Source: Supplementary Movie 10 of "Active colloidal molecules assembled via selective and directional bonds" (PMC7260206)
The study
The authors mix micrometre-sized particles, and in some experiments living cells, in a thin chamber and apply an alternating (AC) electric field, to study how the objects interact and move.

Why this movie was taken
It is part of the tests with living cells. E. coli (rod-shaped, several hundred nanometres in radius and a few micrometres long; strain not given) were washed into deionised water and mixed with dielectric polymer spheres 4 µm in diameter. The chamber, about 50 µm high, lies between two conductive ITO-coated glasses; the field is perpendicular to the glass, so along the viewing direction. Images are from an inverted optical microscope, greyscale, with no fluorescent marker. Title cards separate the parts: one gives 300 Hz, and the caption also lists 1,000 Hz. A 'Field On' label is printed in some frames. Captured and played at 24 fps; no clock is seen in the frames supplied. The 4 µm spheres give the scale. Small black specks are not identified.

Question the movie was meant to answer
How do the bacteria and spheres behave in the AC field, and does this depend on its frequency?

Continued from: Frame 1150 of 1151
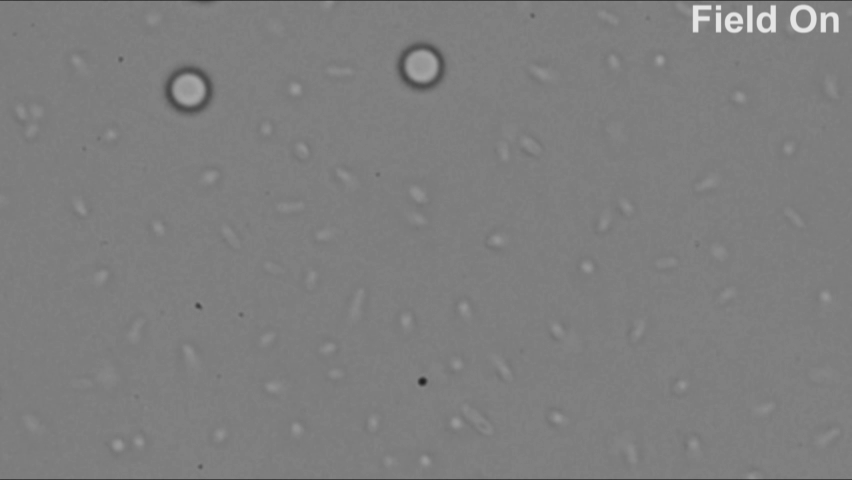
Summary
The system works by electrical polarisation and fluid flow around passive-looking bacteria; it does not appear to need swimming. Without a field (about 3 s), E. coli and spheres are mixed and unjoined. The 300 Hz field starts at about 6 s, and by 9 s some spheres have gathered cells and travel. One sphere speeds up as its two cells slide from opposite sides to the same side. From 15 to 28 s, one to four rods trail each moving unit, held radially, while the sphere leads at roughly 3–6 µm/s. The heading changes as rods are gained, lost or slide round, and one release shows that the attachment is reversible. Flow probably draws cells in and dipole repulsion spaces them out; their unequal balance would drive the unit.

In a second view (34–36 s, field off), cells only jitter and tumble. At about 36.8 s the 1,000 Hz field stands nearly all of them upright within about 0.2 s, probably by torque on their polarised ion clouds. They space out, some pair, and the spheres recruit none. At about 47 s the cells tip back into disorder, most likely because the field is off despite the label.

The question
The movie answers the question largely. At 300 Hz, cells and spheres form moving, steerable units (frames 217–682). At 1,000 Hz, cells stand, spheres recruit none and barely move, and a cell-poor zone of about 7–8 µm surrounds each sphere (frames 991–1138). Two standing cells that start about 4 µm from a sphere's centre move away, one to about 8 µm, the other to nearly 6 µm, so repulsion is seen as well as inferred. The loss of posture at the end supports field control.

Attributing the difference to frequency alone is less secure: each frequency appears in one view, the voltage is not given, and cell density differs. Both retreating cells are pale, so their height is uncertain. At 300 Hz three spheres without a visible cell also moved for a time. One of them moved fastest with units close behind it and nearly stopped once they had gone, so neighbours probably pushed it then; the early movement of the others is unexplained. Flows and charges are not seen.

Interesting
1. Standing cells form lasting side-by-side pairs (frames 934–1051), although most neighbours keep apart. Partners may sit at staggered heights, where dipoles attract. I am confident of the pairing, less so of the cause. Three-dimensional imaging of membrane-labelled cells, with repeated field switching, could separate this from adhesion.

2. One pale, outlined rod stays flat for the whole 1,000 Hz test while its neighbours, including one close beside it, stand (frames 885–1121). It moves and turns, so it is not stuck to the glass; it could be a damaged cell or an empty envelope that polarises weakly. I am fairly sure of the different response, unsure of its meaning. Propidium iodide, with heat-killed and permeabilised cells as controls, would test it.

3. At 300 Hz many rods lie flat even far from any sphere, and a sphere-free group of about ten cells mixes flat rods with round, perhaps standing, cells, yet moves at about 3–4 µm/s (frame 505). Cell length or surface charge may set posture, and mixed postures could make the flow one-sided. This is a guess. Sweeping frequency at fixed voltage with size-sorted cells and surface mutants would test it; non-flagellated mutants would check for swimming.

